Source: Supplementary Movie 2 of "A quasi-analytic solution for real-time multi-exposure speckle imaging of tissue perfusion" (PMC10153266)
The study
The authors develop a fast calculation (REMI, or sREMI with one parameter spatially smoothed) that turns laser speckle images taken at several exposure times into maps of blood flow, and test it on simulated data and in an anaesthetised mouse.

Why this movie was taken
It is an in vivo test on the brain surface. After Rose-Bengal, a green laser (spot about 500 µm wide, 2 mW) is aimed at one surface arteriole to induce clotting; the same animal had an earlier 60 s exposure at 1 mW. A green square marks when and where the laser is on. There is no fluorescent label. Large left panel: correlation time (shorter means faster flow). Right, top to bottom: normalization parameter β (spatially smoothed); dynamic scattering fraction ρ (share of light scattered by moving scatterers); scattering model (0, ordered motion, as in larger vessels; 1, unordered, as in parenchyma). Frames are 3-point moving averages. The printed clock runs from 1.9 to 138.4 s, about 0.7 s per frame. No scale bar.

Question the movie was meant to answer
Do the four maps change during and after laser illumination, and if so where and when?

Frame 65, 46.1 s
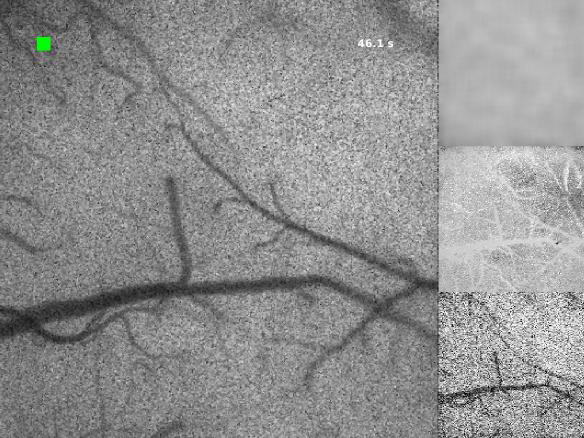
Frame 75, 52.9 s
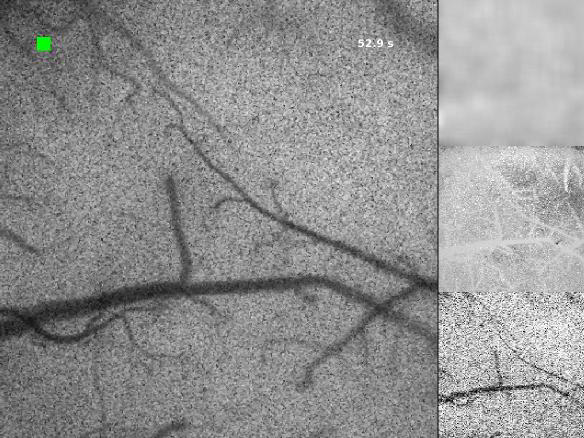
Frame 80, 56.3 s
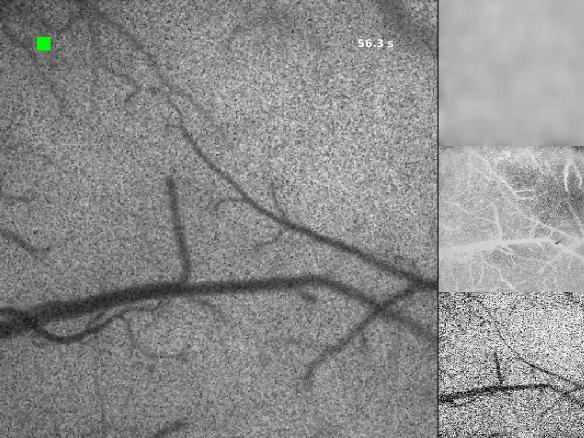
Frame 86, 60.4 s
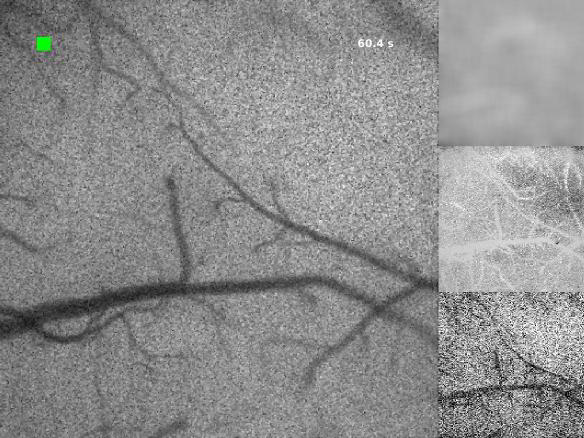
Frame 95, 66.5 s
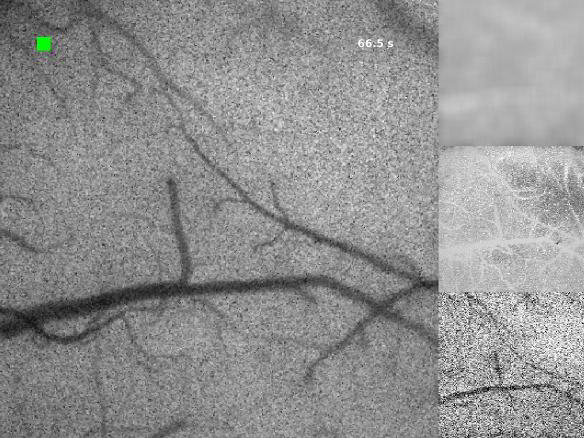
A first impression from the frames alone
Tissue responds in two steps: correlation time lengthens within seconds, the dynamic fraction falls over tens of seconds. Seen: tissue near the fork reaches nearly its full correlation-time change by about 45 s. The low dynamic-fraction region is then only a small spot; it widens by 53-57 s and again between about 78 and 92 s, ending as a broad rounded core. Inference: loss of directed flow and immobilisation of scatterers may be separate stages, for example slowed capillaries followed by stalled or clotted ones. If so, the dynamic fraction reports something a flow index alone would miss. The 3-point average spans only about 2 s, so it cannot create a lag of this length. A fit that separates the dynamic fraction less well at long correlation times could contribute.

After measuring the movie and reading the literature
Flow slows first, moving scatterers fade later
In the stronger of two clotting exposures in one mouse, brain blood flow slowed within seconds while the share of light scattered by moving material fell over about a minute; in both exposures that fall was concentrated in a small round patch rather than everywhere flow had slowed.

The lag is real, but in one of two exposures from a single mouse. At 2 mW, core tissue reaches half its correlation-time (τ) change about 4 s after the laser comes on and half its dynamic-fraction (ρ) fall at about 19 s; the difference is 15.1 s, CI 13.0-17.1. All six rings agree, 97 placebo discs show no comparable fall, and β, raw values and laser switching do not explain it. After early growth the ρ patch mainly deepens rather than widens, and the reported steps are not distinguishable from field-wide fluctuation.

At 1 mW there is no lag: half-times are 28.7 s for ρ and 27.0 s for τ, and τ ends as high as at 2 mW. Both partly recover afterwards. A fixed two-step tissue response is therefore not supported; nor can I claim that ρ moves first or independently of τ in time.

What holds in both exposures is a split in space. Away from vessels and at equal slowing, ρ falls by 37.8 levels in the core and 4.6 outside at 2 mW; at 1 mW the values are 17.3 and 5.0 at similar slowing. The patch is about 570 µm wide, near the stated 500 µm beam. My reading, at about 65%, is that arteriole blockage slows a broad territory quickly at 2 mW, while something inside the probable light spot immobilises scatterers gradually. Clotted or stalled shallow capillaries are the simplest candidate. An emulated sREMI keeps ρ at 0.847-0.873 when capillary-type flow slows twentyfold with constant ρ, and recovers a true ρ fall with little τ change, so fit cross-talk is an unlikely main cause.

Evidence against, or missing: the beam is not drawn, so the footprint is inferred from the ρ patch; a small ρ loss also occurs outside; τ and ρ changes correlate overall (r -0.45 and -0.68); light-locking and dose proportionality failed. Cause and cell type are untested. Slowed capillaries that stall later remain possible (about 18%), as does swelling.

The source paper reports the ρ decrease in both movies and proposes shallow capillary occlusion for the mild one. Fig. 4 gives ρ only before and after; Fig. S5 could be read only as a caption. PMC7673709 showed raised static scattering in a stroke core. What remains new is modest: seconds-scale timing at one dose, and local ρ loss at matched slowing. Patterned light on arteriole or parenchyma alone, with two-photon red-cell imaging, would decide it.

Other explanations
1. First reader's sequence, slowing then stalling in the same capillaries (about 18%). For: the 2 mW order; a small ρ loss (-4 to -8) also appears outside the patch, partly late. Against: equal slowing outside the patch gives little ρ loss in both exposures; no lag at 1 mW. Stalling after the movie ends is open.
2. Static scattering from swelling, oedema or clot instead of stalled capillaries (about 12%). For: static scattering rises in an MCA-occlusion core. Partial ρ recovery at 1 mW (28%) is only weak evidence against, since τ recovers too (64%).
3. Fit cross-talk as main cause (about 4%). For: the paper warns that slow scatterers may be read as static; vessel-type scattering at long τ does bias ρ, but upward, 0.859 to 0.951. Against: equal-τ comparison and simulations. The emulation used tabulated models, not the authors' code.
4. Stray light, drift or β error (about 1%): checks.

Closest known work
Nearest opened: the source, PMC10153266. Same data, same ρ decrease, same shallow-capillary idea. Left as new: the 15 s lag at 2 mW, and the local ρ loss at equal slowing in both exposures.
PMC7673709, Dynamic light scattering imaging (opened): static scattering rises in the MCA-occlusion core while flow falls more widely; before/after, five mice, no seconds-scale kinetics in the passages read.
PMC6382883 (opened): traditional against artery-targeted photothrombosis, multi-exposure speckle at 6-120 h; flow only in the passages read.
PMC6062776 (opened): flow during targeted photothrombosis, single-exposure speckle; no dynamic fraction.
Abstract only: PMC10581236, PMC3444343 (Rose-Bengal light occludes capillaries or small lit vessels).
No paper plotting ρ against time during photothrombosis was found; only titles and abstracts of open papers were searched.

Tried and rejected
Ρ preceding τ, or changing without it, at 1 mW: withdrawn, half-times equal.
ρ fall locked to the light: not kept. For: at 1 mW ρ turns up after laser-off (+0.40 grey/s). Against: τ recovers as well; same-tissue ρ at 1 mW stopped falling by about 40 s with the laser on, and the own-centred slope at 35-58 s has a CI including zero; at 2 mW the after-off slope depends on the window, -0.335 over 60-88 s or -0.018 over 60-101 s.
Dose proportionality: one registered disc suggested it (-0.37 and -0.80), own-centred discs did not (-0.65 and -0.81), and display scales may differ (remote ρ 151 against 183).
Identical patch in both movies: registered centres lie about 18 px (270 µm) apart; map correlation 0.56.
Stepwise widening.
Regression on a spot model (R2 0.92) is partly circular, because the spot was centred on the ρ patch; the equal-τ tests share that centre, and the τ-only selection does not. In that selection τ and ρ changes still correlate overall: r -0.45 at 2 mW, -0.68 at 1 mW.

